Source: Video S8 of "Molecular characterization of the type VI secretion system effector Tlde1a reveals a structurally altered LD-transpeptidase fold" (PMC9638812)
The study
Tlde1a is a toxin that acts on peptidoglycan, the cell wall layer in the periplasm. The authors solve its crystal structure, change single conserved residues, and test what each change does to toxicity in E. coli and to enzyme activity in vitro.

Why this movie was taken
It is one of ten time-lapse movies (wild type, a catalytic cysteine mutant as control, and other point mutants), one strain per movie. Here E. coli carry the plasmid pBRA SP-Tlde1 H129A: histidine 129, part of the conserved LD-transpeptidase motif, is replaced by alanine, and a signal peptide sends the protein to the periplasm. Cells sit on an LB-agarose pad with 0.2% L-arabinose, which induces expression, plus streptomycin, at 30 °C. Single panel, greyscale, 63× phase objective; no fluorescent marker is described. One image every 15 min for 17 h; printed clock in hours:minutes. Scale bar 5 µm.

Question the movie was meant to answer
How do cells making this variant grow and divide, and what size and shape do they have over time?

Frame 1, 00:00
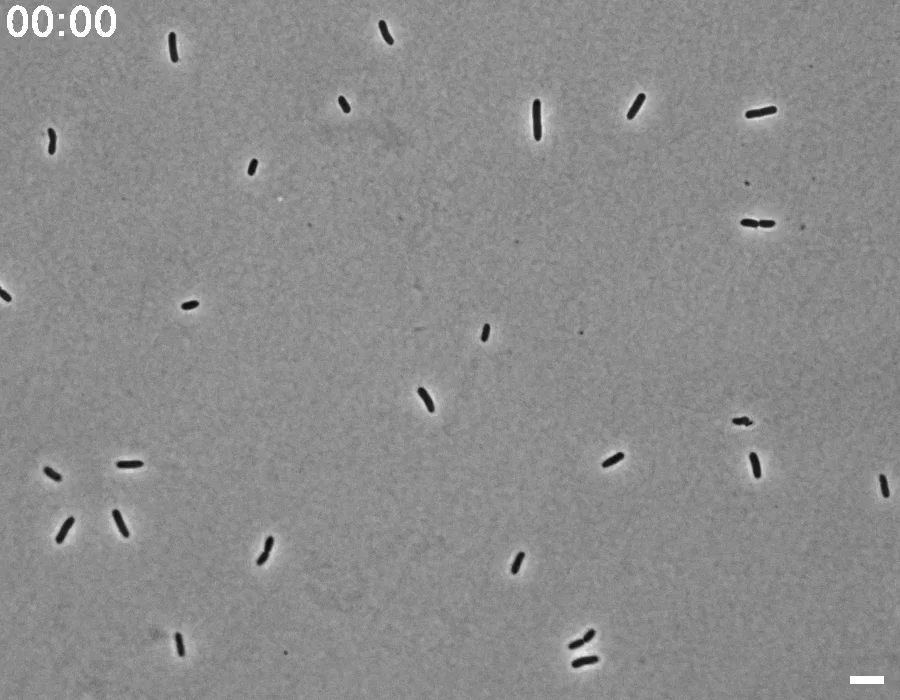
These E. coli are holding their shape with an intact peptidoglycan sacculus, the mesh of glycan strands crosslinked by short peptides that resists turgor in the periplasm. To grow, a rod must insert new strands along its sidewall, then build a septum at midcell and split it. Both steps need tetrapeptide and pentapeptide stems in the right form. Earlier work indicates that Tlde1a attacks these stems through an LD-transpeptidase-like fold with a catalytic cysteine, trimming tetrapeptides or swapping their terminal D-alanine for another D-amino acid, so that crosslinking is starved and cells swell and lyse. Here arabinose drives the H129A variant, and the signal peptide sends it to the periplasm. The test is whether the toxin still harms the wall without this conserved histidine. If it does not, the cells should form ordinary microcolonies of rods.

At time zero little toxin has probably accumulated. The cells are scattered, mostly single, straight or slightly bent rods about 2.5–6 µm long, uniformly phase-dark, as expected of dense cytoplasm behind intact envelopes. Several are constricted at midcell or lie as end-to-end pairs, so division was under way when they were plated. One small, ragged cell may already be damaged, but it cannot be attributed to the toxin.

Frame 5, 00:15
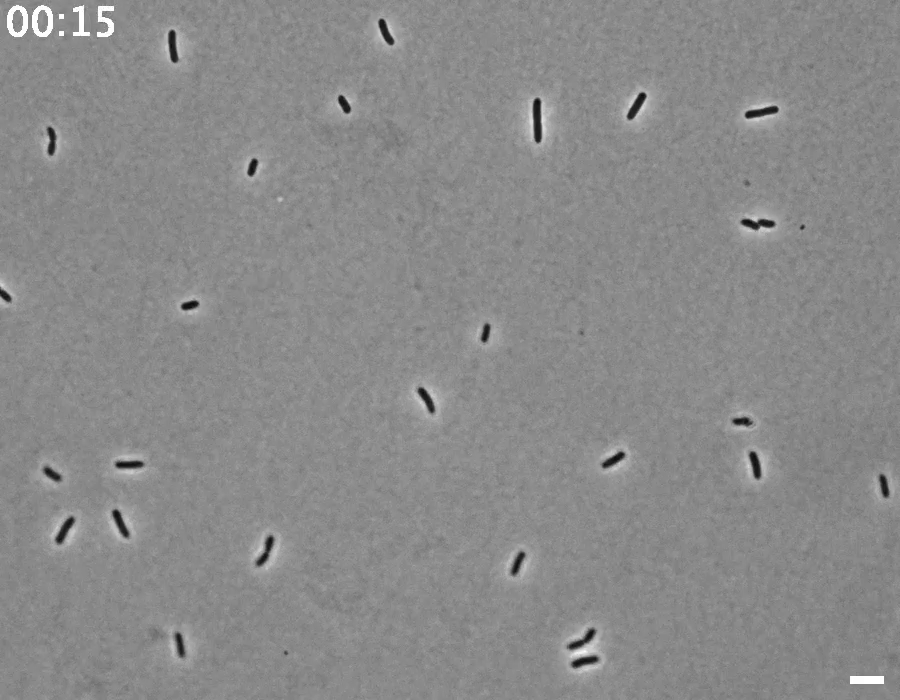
The cells have only begun to grow, and their walls still hold. The longest rods have lengthened slightly, by perhaps 5–10%, at unchanged width, which fits new strands going into the sidewall; most of the short cells barely change. In LB at 30 °C, E. coli in full growth would be expected to gain more than this in 15 minutes, so the population is probably still in lag after transfer to the pad. A slowing effect of the toxin is possible but unlikely this early, because the variant must first be made and exported.

In one end-to-end pair, the sisters have tilted out of line and their facing poles now overlap slightly. This suggests that the septal wall between them has been largely or wholly split, normally the work of amidases, letting growth push the poles past each other. No cell has rounded, bulged or lost its dense cytoplasm. The ragged cell has not grown, consistent with damage before imaging.

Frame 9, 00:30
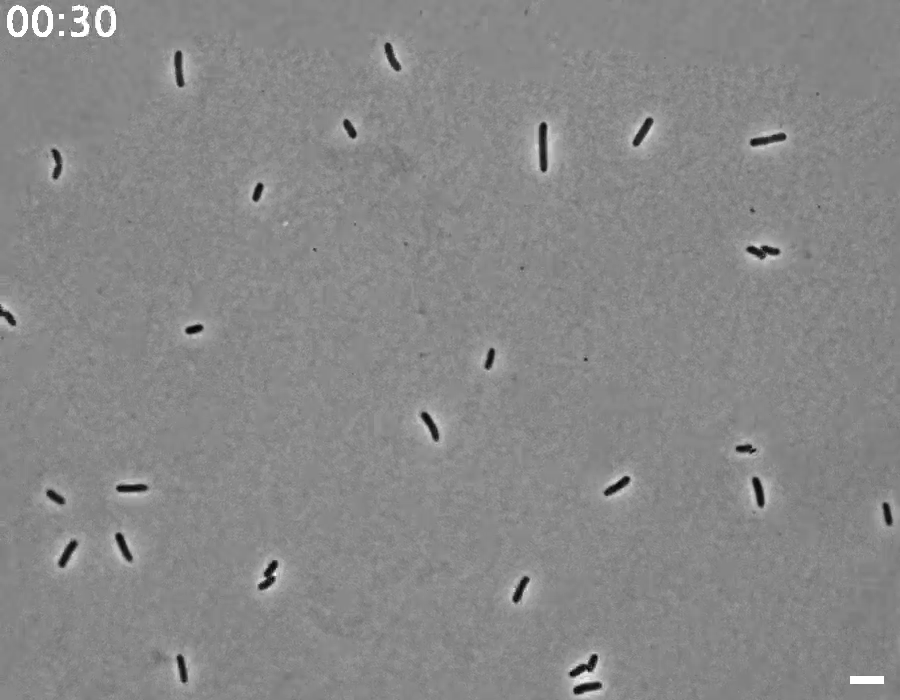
The cells are finishing divisions begun before plating. In two pairs that were still joined end to end at a bend, the sisters are now offset side to side at their facing poles, as in the pair noted earlier, which now overlaps further. Their septal peptidoglycan has therefore been largely or fully split, and growth on the confining pad probably pushes the new poles past each other. So far the variant has not blocked this last step, although these septa were mostly built before much of it could accumulate.

Elongation is now speeding up across most of the population. The longer rods have gained roughly another 10–14% in length in 15 minutes, and most shorter cells about 6–20%, all at unchanged width, so sidewall synthesis is restarting in cells of every size. A few founders have not lengthened measurably. The pace is still below that expected for LB at 30 °C, which fits cells leaving lag. None has swollen, rounded or turned pale. The slightly jagged outlines probably reflect image processing rather than wall damage. It is still too early to judge H129A's toxicity.

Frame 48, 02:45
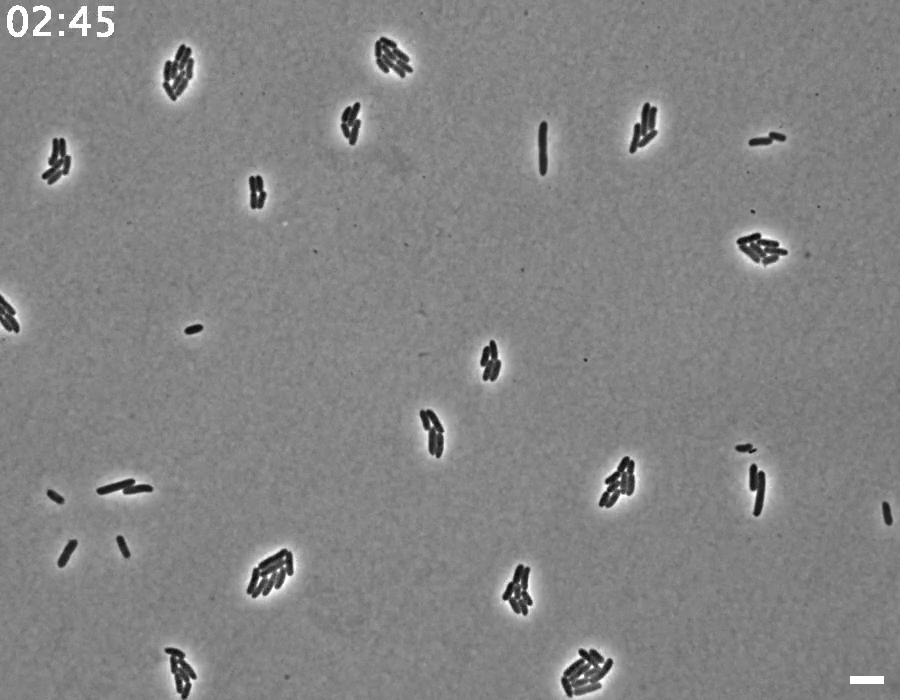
The E. coli have left lag, and most lineages now grow and divide steadily, so their walls support both elongation and septation while the H129A variant should be accumulating. Single rods have become microcolonies of about four to eight cells. Biomass doubles about every 57–86 minutes after 01:00, and in one well-resolved lineage the step from four to eight cells takes roughly 45 minutes. Daughters remain narrow, phase-dark rods that split cleanly and slide alongside their sisters. Crosslinking is therefore adequate so far, but this does not yet show reduced toxicity: in the paper's wild-type movie cells at the same hour are also dividing as ordinary rods.

The population is uneven. Several founders have not grown at all, even though lag is over elsewhere. The longest rod and one end-to-end pair elongated until about 00:45–01:00 and then stopped, the pair separating. One short cell shrinks abruptly, from about 4.9 to 4.3 µm between 01:00 and 01:15, then to 3.8 µm while it begins to fade, as if it were losing turgor without bursting. None swells. Plating damage, dormancy or plasmid loss under streptomycin (if the plasmid carries the resistance) could explain the arrests. The cysteine-mutant movie also has non-growing founders, so an active toxin is not needed.

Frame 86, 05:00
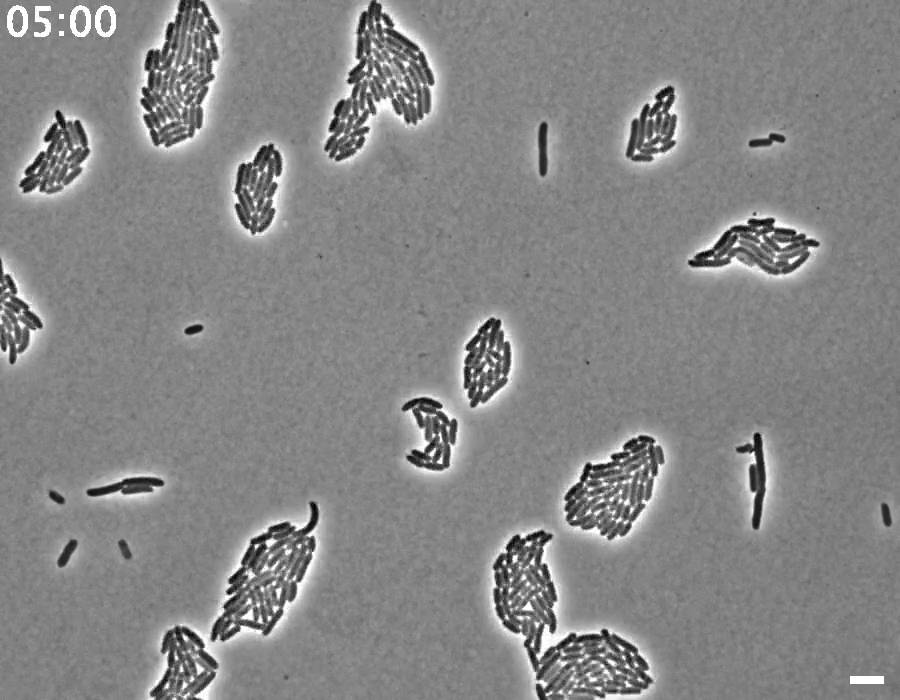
The E. coli expressing H129A keep building and splitting wall at nearly full pace. Colonies of about four to nine cells have grown to roughly a dozen to more than sixty. The faster lineages double about every 50 minutes and the slower colonies in about 65–80. Progeny remain mostly narrow, dense rods, with no swelling or obvious bursting, so crosslinking still supports turgor and septation. In the paper's wild-type movie, by contrast, cells have thickened, lengthened and curved by this hour, and some have already left pale ghosts. This is the first point at which weakened toxicity can be read from shape, if the variant is well expressed.

Growth against neighbours and the pad bends packed rows of cells, and two neighbouring colonies have met and fused. One colony's edge cell has lengthened into an outward hook, and another colony is curling into a crescent with an arched cell at its end. Uneven adhesion or crowding probably bends them, though mild wall or division defects remain possible.

The longest rod and several short cells remain arrested. The shrunken short cell has lost more of its contrast, mostly by about 03:30, while keeping a rod outline, suggesting loss of cytoplasmic density through a leaky envelope rather than bursting; the toxin's role there is unknown.

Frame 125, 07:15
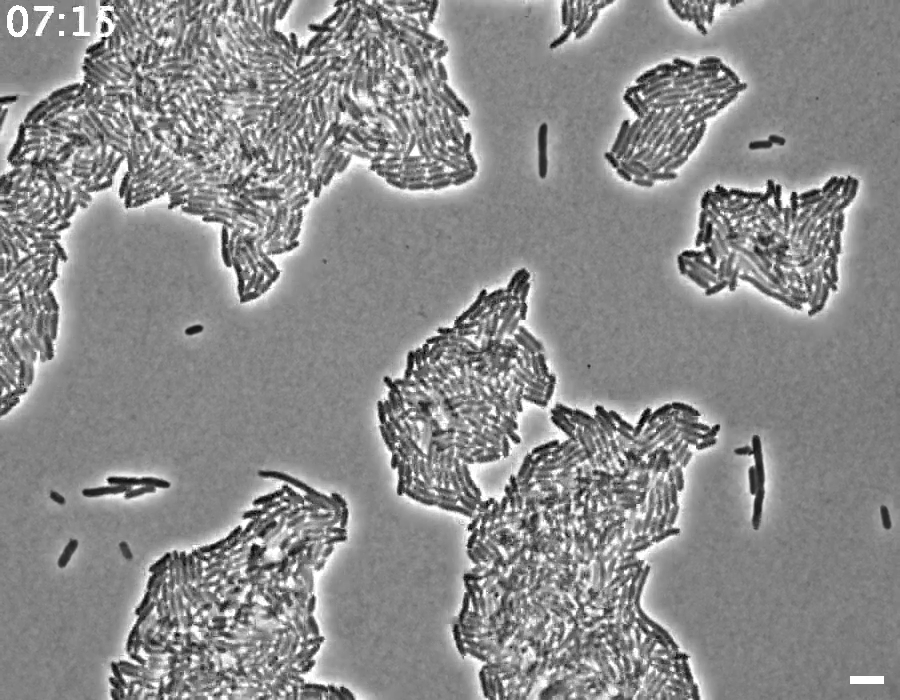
The E. coli expressing H129A now grow fast enough to outgrow their single layer. Separate colonies roughly quadruple in area, a doubling time near 60–70 minutes, though area undercounts stacked cells. Neighbouring colonies merge into broad sheets, and dark, overlapping cells appear inside the larger ones from about 06:00–06:15. In other E. coli colonies under agarose, interior cells are forced out of the plane once sideways forces from growth and friction overcome the pad's compression (PMC4208374); the same probably happens here. Cells at the edges remain narrow, dense rods, so wall synthesis and division still look sound, but lysis inside the stacked regions could be missed.

The crescent colony touches its neighbour by about 05:30 with its notch still open, and then fills the notch with ordinary rods by about 06:15, so crowding explains its arch better than a wall defect. The hooked edge cell extends from about 5.5 to 9 µm by 06:00 and to about 10–11 µm by 06:30, then gains little as its colony grows up against it. Division is probably delayed in that lineage, unless two cells lie end to end. One small group lengthens and shifts slightly, so it is slow rather than arrested; a second, made of three unusually long cells, has almost stopped growing. The other isolated cells barely change, and the pale one neither recovers nor bursts.

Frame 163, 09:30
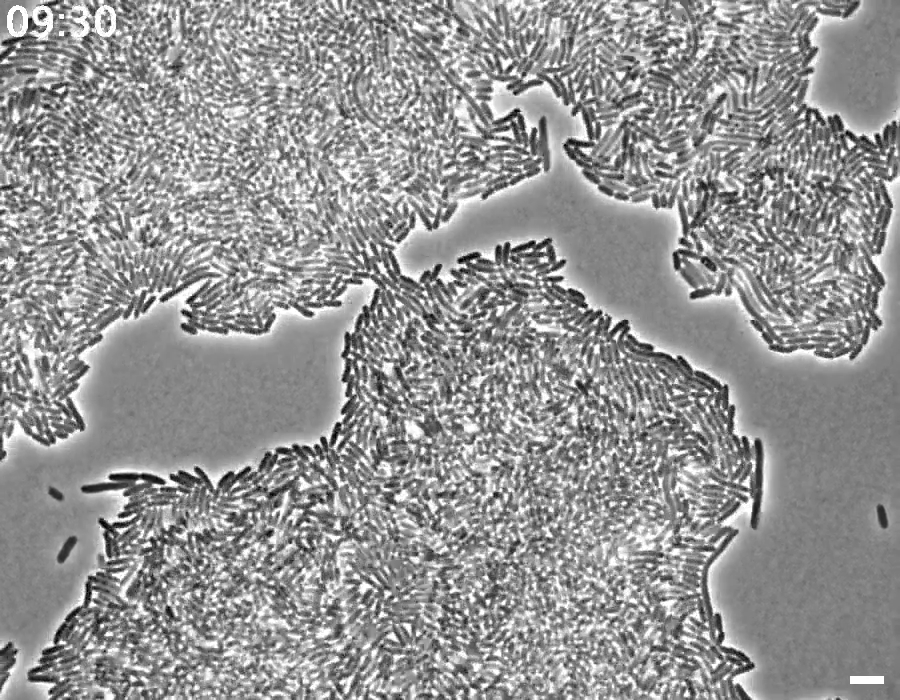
The E. coli expressing H129A are turning separate colonies into a nearly continuous lawn. The two central colonies seal the gap between them by about 08:00, those near the isolated cell pair merge by about 09:00, and the large sheets bridge by 09:30. Well-resolved colonies only roughly double or slightly more in area over these 2¼ hours, slower than before. Stacking probably hides part of the growth, but crowding and local nutrient depletion may also be slowing it.

Interior cells now look shorter and more granular than the narrow rods of about 3–4 µm at the margins. Overlapping or tilted cells could produce this, as could smaller daughters made as nutrients run down. Cells at readable edges show no swelling or ghosts, so their walls still sustain elongation and septation, consistent with reduced toxicity.

The longest rod stays undivided as a colony reaches its side. Three isolated short cells remain arrested despite vigorous neighbours, so conditions on the pad as a whole cannot explain their arrest. The advancing sheet covers the pale cell, leaving its fate unknown.

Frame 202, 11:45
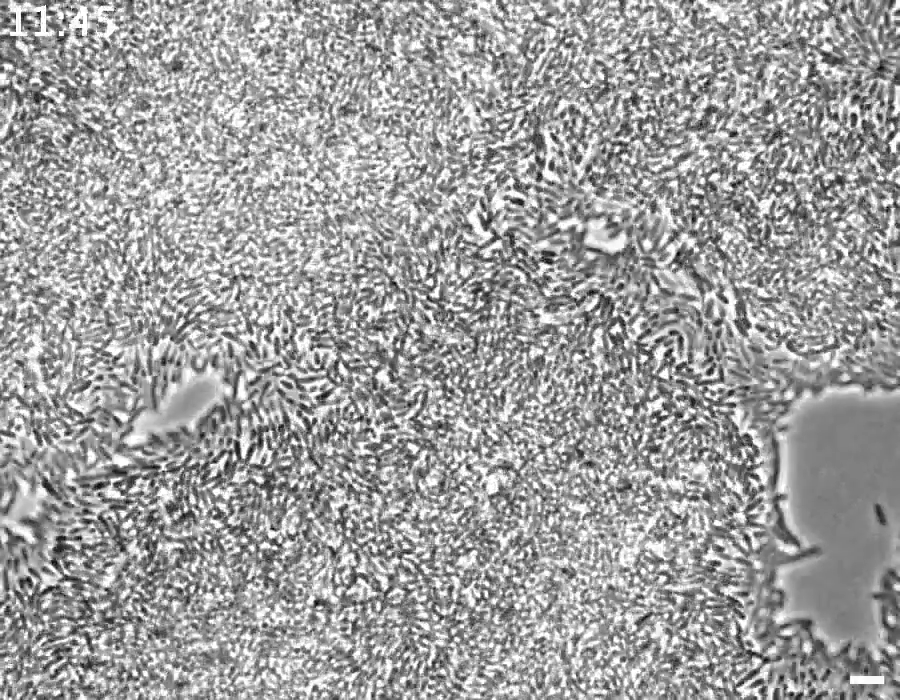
The E. coli expressing H129A have joined into one lawn, and their continued growth is filling the last bare pad. The already bridged sheets meet along further seams by about 10:15–10:30, enclosing pockets that shrink to slits by 11:45. Through 11:15, most cells lining these pockets are still narrow, dense rods without swelling or visible lysis, so their walls still support turgor, and reduced toxicity remains the best reading.

Fronts around the remaining clearing advance only a few micrometres. Growth there has probably slowed or been diverted into stacking, with nutrients running down; area no longer measures it. The shorter, blurrier cells at 11:45 coincide with a focus change, so they do not show a real size change.

Of the three arrested short cells, the sheet takes in one by about 10:30 and another by about 11:00, neither having visibly grown. The third lies unchanged in the clearing. The longest rod seems to be nudged sideways at the colony edge, still undivided while it can be traced. The long end-to-end rods of the stalled small group are also carried along, lying flat on the lawn's rim; they stay dense and straight-sided, so these cells have stopped growing without losing wall integrity.

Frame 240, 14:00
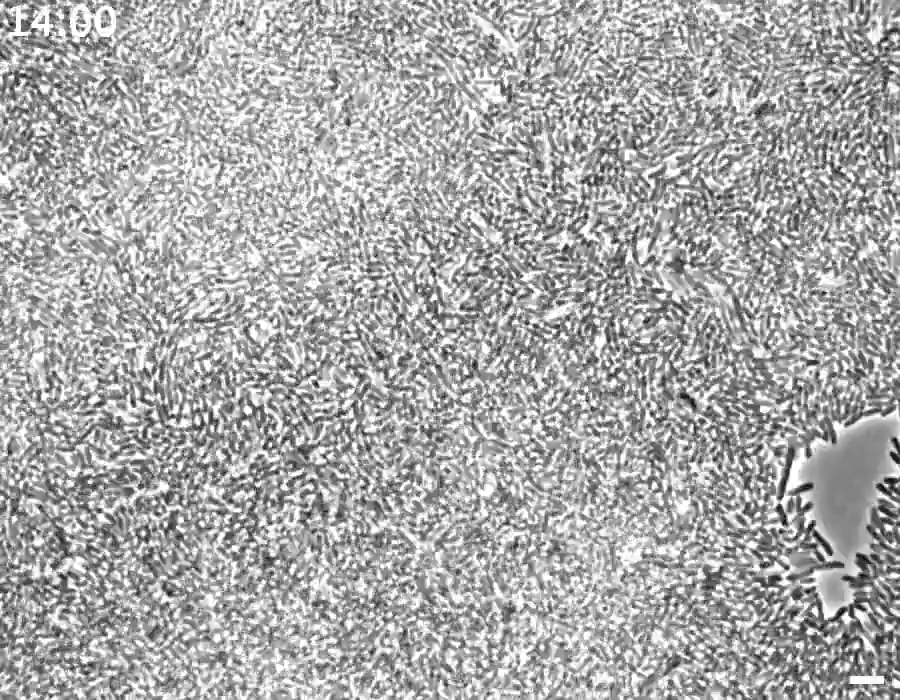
The E. coli expressing H129A are still making enough biomass to close most of the remaining gaps. The central pocket is largely filled by about 12:30 and the elongated one by about 13:30, while the last clearing shrinks to roughly 40% of its area. Its fronts advance only about 4–8 µm in most places over 2¼ hours, which fits slow growth, probably from nutrient depletion, with some of it still going into stacking.

In the sharp views at 12:00 and 14:00, cells at the clearing's edge are mostly narrow, dense rods about 2.5–4 µm long, with no swelling or ghosts. Their walls therefore still hold turgor late in the run, and reduced toxicity remains the best reading. The clearest edge rod of 7–8 µm belongs to the small group that had stopped growing hours earlier and has been carried on the lawn's rim, so it says little about division in the growing cells. One or two other long rim rods at 12:00 may mark delayed division in a minority, from residual toxicity or ordinary variation. Interior cells look shorter, but overlap hides their true length.

The advancing sheet reaches the last arrested short cell by about 13:15, before it has grown or lysed.

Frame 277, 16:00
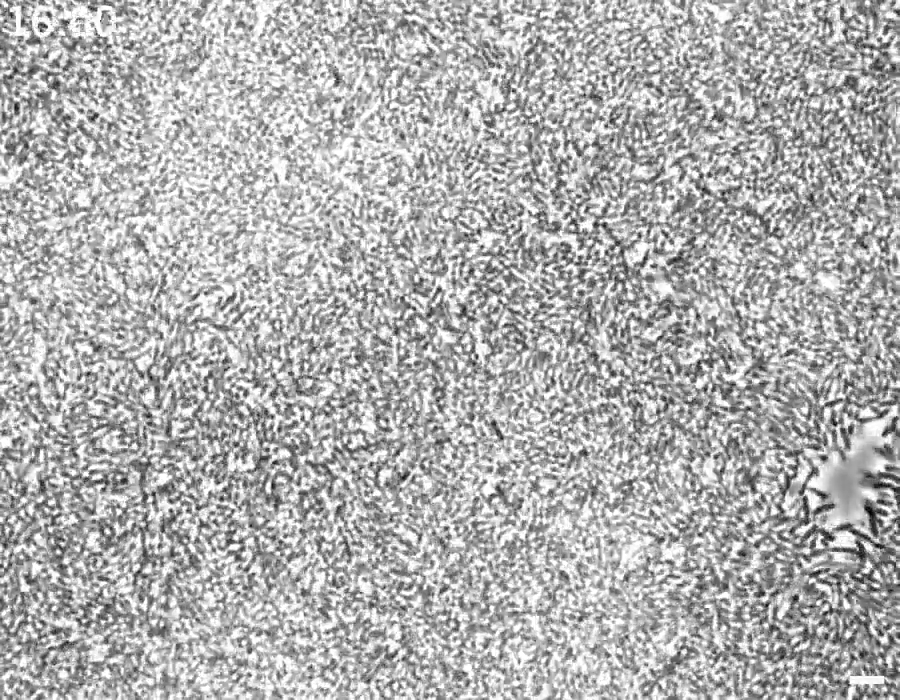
The E. coli expressing H129A are still adding a little biomass, but the lawn is now barely expanding. The last clearing loses roughly half its area in two hours. Its narrow lower lobe is invaded by rods from about 14:15 and is nearly filled by 15:45, while the main fronts move only about 1–6 µm. That is slower than before and fits cells approaching stationary phase as nutrients run down, although stacking may still hide some growth.

Cells at the edge jut into the clearing as separate, dense rods, mostly about 2.5–5 µm long, without bulging or ghosts. Even after some 16 hours on inducer their walls hold turgor, which supports reduced toxicity provided the variant is made and exported. The longest readable edge rods are now only about 5–5.5 µm, so delayed division is not evident here.

Inside the lawn, aligned rows give way to a finer, granular texture. Stacking, tilting and shorter slow-growing cells could all contribute, but blur prevents measuring size or excluding scattered lysis there.

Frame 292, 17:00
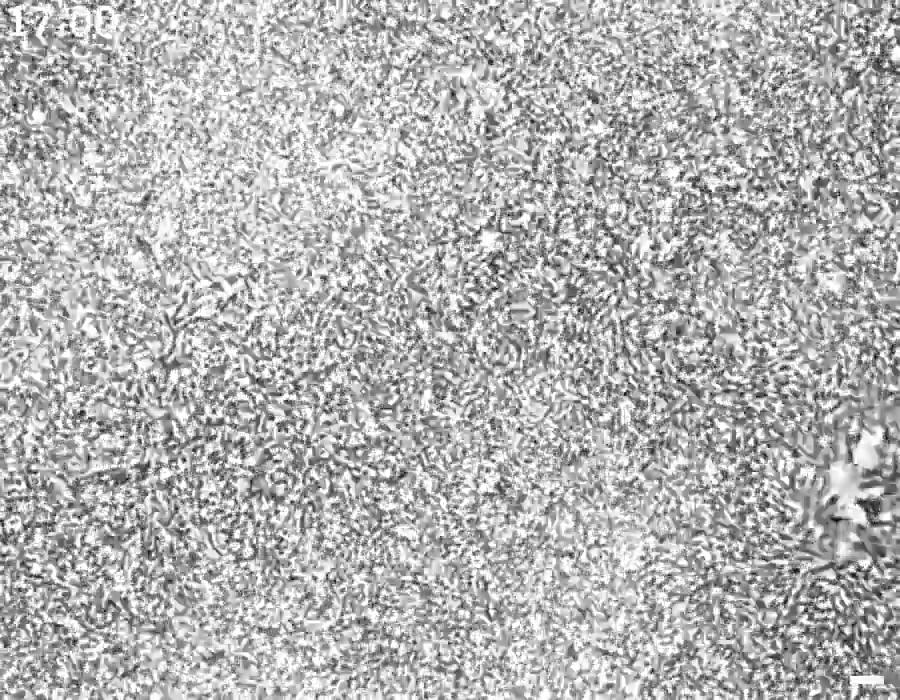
The E. coli expressing H129A are still growing slowly into the last bare pad at the end of the run. Through 16:45, dense, narrow rods push in from several sides and pinch the clearing, and by 17:00 only small, partly separated gaps remain. The fronts move only about 1–3 µm, so growth has not sped up; a small gap simply loses a large share of its area. Through 16:45 these edge cells show no swelling or ghosts. The smeared texture at 17:00 is mostly compression, so it shows neither lysis nor a real shape change.

Overall, most lineages elongated and divided from early on, which makes rescue by rare toxin-resistant mutants unlikely. The paper's wild-type movie ends with swollen cells and pale ghosts and never forms a lawn, whereas the cysteine-mutant movie ends, like this one, in a lawn of rods. The H129A cells thus resemble the catalytically dead control. That fits the role of this histidine in other LD-transpeptidases, where it forms a catalytic triad with the cysteine (PMC3605043). Losing it would probably spare the peptide stems needed for crosslinking. Poor expression or export could look the same, so protein levels and the enzyme assay must decide.

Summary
E. coli withstand turgor with a crosslinked peptidoglycan sacculus, which they must extend along the sidewall and split at septa to multiply. Tlde1a is thought to spoil the peptide stems needed for crosslinking; this movie tests the toxin without its conserved histidine. Cells leave lag during the first 30–60 minutes while finishing divisions begun before plating. By 02:45 most lineages have made about four to eight dense, narrow rods. Biomass doubles in about 57–86 minutes up to then and in about 50–80 minutes through 05:00. From about 06:00 colonies stack, and by 11:45 they have fused into one lawn. Growth then slows, probably as nutrients run down, although rods still enter the last clearing at 17:00. No swelling or lysis is seen in readable cells, so their walls support elongation and division. In the paper's wild-type movie cells have thickened and begun to lyse by 05:00; in the cysteine-mutant movie they form a lawn, as here. A minority of founders never form colonies. Strongly reduced toxicity is the likely explanation, if the variant is made and exported.

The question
Most cells making H129A grow and divide as ordinary rods, typically 2.5–5 µm long at readable edges and of near-constant width, without rounding or bulging. The movie shows this clearly through about 07:15 (00:00, 02:45, 05:00, 07:15). The view at 02:45 alone cannot separate them from wild type, which still looks normal then; 05:00 can. Later the answer is partial: edge cells at 14:00 and up to 16:45 remain dense rods, but stacking, blur and compression hide interior cell size and possible scattered lysis, and 17:00 cannot support size measurement. Eight of about 26 founders stall and two grow slowly. By shape and growth H129A matches the cysteine mutant rather than the wild type; loss of enzyme activity is not proved without protein levels and the enzyme assay.

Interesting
1. Some cells arrest after growing. The longest rod extends from about 6 to 8 µm by 00:45, then stops undivided; another founder elongates until about the same time, divides once and stalls. They were therefore alive after plating. The cysteine-mutant movie also contains stalled founders, some after a single division, so active toxin is not required; plasmid loss under streptomycin is possible. The arrest is clear, its cause unknown. Compare arrest with and without arabinose, with a plasmid reporter.

2. A few lineages lengthen without dividing on time. One edge cell hooks outward and reaches about 10–11 µm by 06:30, and two slow lineages contain rods of about 5–7 µm. One of these nearly stops growing by about 05:00, and its 7 µm rod is still dense at the lawn's rim at 14:00. Division may lag behind elongation, perhaps from mild septal wall stress. I am only moderately sure of the delay, since end-to-end cells can look like one. Label membranes, FtsZ and new peptidoglycan with fluorescent D-amino acids.

3. One arrested cell shrinks and pales without bursting. It shortens abruptly from about 4.9 to 4.3 µm between 01:00 and 01:15, loses nearly a third of its contrast by 03:30, and is about 3.2 µm long at 07:15. It may be losing turgor and cytoplasm through a leaky membrane while its wall holds. Confidence in the cause is low because it is one cell. Test with propidium iodide and cytoplasmic GFP.

